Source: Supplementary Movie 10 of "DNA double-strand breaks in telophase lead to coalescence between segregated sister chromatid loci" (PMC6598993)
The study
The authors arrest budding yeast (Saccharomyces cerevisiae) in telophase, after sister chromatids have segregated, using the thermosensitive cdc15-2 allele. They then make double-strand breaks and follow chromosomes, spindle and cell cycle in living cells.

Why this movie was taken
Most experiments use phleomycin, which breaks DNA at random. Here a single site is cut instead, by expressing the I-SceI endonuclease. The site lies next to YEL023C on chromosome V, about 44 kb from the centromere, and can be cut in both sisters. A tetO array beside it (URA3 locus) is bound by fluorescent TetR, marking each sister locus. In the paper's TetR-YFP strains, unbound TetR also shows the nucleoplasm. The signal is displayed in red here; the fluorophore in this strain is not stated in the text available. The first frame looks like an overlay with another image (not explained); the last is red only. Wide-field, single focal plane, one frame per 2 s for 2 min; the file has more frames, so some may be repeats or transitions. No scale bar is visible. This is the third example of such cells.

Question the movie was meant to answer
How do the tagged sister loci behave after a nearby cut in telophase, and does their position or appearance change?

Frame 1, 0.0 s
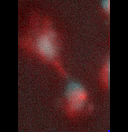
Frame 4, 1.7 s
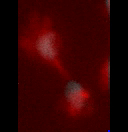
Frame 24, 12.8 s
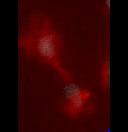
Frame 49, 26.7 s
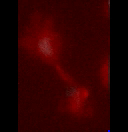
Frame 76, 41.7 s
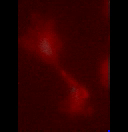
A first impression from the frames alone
The incoming strand points straight at the resident sister locus before any visible contact. Frames: from 1.7 s, while a dark gap remains, extending the strand's axis leads close to the resident focus rather than to the centre of the lower nuclear signal. The same alignment holds as the rod arrives. Later, at about 82-102 s, rod and outer focus form one nearly straight ridge. Inference: both loci may lie on one track or tether, such as residual spindle microtubules, a stretched nuclear envelope edge, or DNA still linking the sisters below detection. The notes treat the meeting as an encounter after crossing; a pre-existing alignment would make it guided. It could also be simple geometry, if the bridge joins the nucleus at that shoulder.

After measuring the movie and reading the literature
A stretched DNA strand points toward its sister
In one damaged yeast cell, a stretched strand carrying one chromosome mark points within a few degrees of its sister mark for about 20 seconds before they meet, most simply because it lies along a bridge between the two nuclei that leads to that side.

The tests that would show guidance could not be run. They need many cells, 3D stacks, a spindle label and linkage mutants; the movie gives one cell in one plane.

In this telophase-arrested cell one tagged locus is drawn into a thin strand from the upper nucleus, while its sister is a bright spot on the bridge-facing shoulder of the lower nucleus. The first reader saw the strand aim at that spot before touching it.

The early alignment is real in this cell. In the nine distinct images of the first 20 s the strand passes 2.4-4.0 degrees from the resident locus and 9.0-12.7 degrees from the nuclear centroid, and is closer to the locus in 8-9 of 9 whichever part of the strand is fitted. From about 21 to 33 s the strand bends. Its near part then misses the locus by 12-14 degrees (closer in 0-1 of 6), while fits reaching further along miss by 6-9 degrees (3-4 of 6). So the claim that the same alignment holds is only partly right. Repeated frames leave about 14 distinct images in the window.

Alignment is not evidence of guidance by itself. A spot placed anywhere in the lower nucleus would pass within 3 px of the axis in 21-35% of cases, or 15-26% at the rim. The empty-looking gap is empty only in red. In the first frame, a second nuclear signal fills about half of it, and a faint thread of that signal, above background, runs along the strand through the rest. The tip does not visibly abut the nucleus: 9.5 px separate their half-maximum edges. That second signal is unlabelled; the strain carries LacI-YFP, whose foci are lost at this temperature, so nucleoplasm is an inference. The strand has far more TetR relative to that signal than the nucleus has, agreeing with the authors' reading of an elongated locus.

I therefore favour a strand lying in a nuclear bridge that enters on the resident locus's side (about 70%). Against this, the thread was measured in one frame, and the early alignment is tight. Its cause is untested.

The two comparable movies do not repeat it: 0 clear cases of 2. Movie 9 is 16-58 degrees off with a poor fit, and cannot separate locus from centroid. Movie 8 varies from 0 to 28 degrees. Neither refutes guidance.

The paper reports the elongated crossing and merging (Supplementary Fig. 8; movie descriptions), and its Discussion and reviewer replies propose persistent links and envelope tethering. What is left is an unreported alignment in one cell, of modest interest.

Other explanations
1. Residual DNA link between the sisters (unreplicated or intertwined DNA), about 10%. For: early alignment in 8-9 of 9 images; the far part bends toward the focus side; source Discussion proposes zipping from persistent links. Against: no link is seen; Movie 9 gives no support. The bend at 21-33 s does not refute it, because a link may be slack or attached through the far part.
2. Shared microtubule track, about 7%. For: fibres cross the neck in Movie 12. Against: no tubulin label here; Movie 12 is another strain with phleomycin; the paper says interpolar microtubules weaken.
3. Nuclear envelope edge as guide, about 5%: hard to separate from the bridge itself.
4. Chance projection in one focal plane without a bridge, about 6%; 15-35% by position alone.
5. Compression or display artefact making the strand, about 2%: it persists and moves over tens of distinct images.

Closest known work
Nearest opened: PMC6598993 (source; several long passages and figures). Same: this movie, the elongated locus through the neck, merging, and the linkage idea. Left as new: only that the strand points near the resident locus before contact, in 1 cell. PMC12604858 (opened, keyword passages): late-mitosis breaks, cohesin return, cites regression and coalescence; no strand alignment in what I read. Not opened, search abstract only: PMC7210879 (DNA synthesis continuing in anaphase in 20-40% of yeast cells), PMC11253511 (Msc1, envelope protein in late-mitosis repair), PMC7464157 (anaphase bridge review). Searches 29-33 and 35 returned nothing on a strand pointing at its sister locus.

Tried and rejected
Treating frames as independent: rejected. My first reading that pointing is simply lost at 21-33 s: narrowed, because it holds for the near part only (0-1 of 6) and longer or farther segments give 3-4 of 6. My first statement that the tip already abuts the lower nucleus: withdrawn; half-maxima are 9.5 px apart with only the faint thread between. First Movie 9 orientation caught the bright cell outline; redone with a poor fit. Strand as pure nucleoplasm: rejected on red-to-green ratio. Movie 5 H2A bridge: bridge in another strain, cannot test alignment.

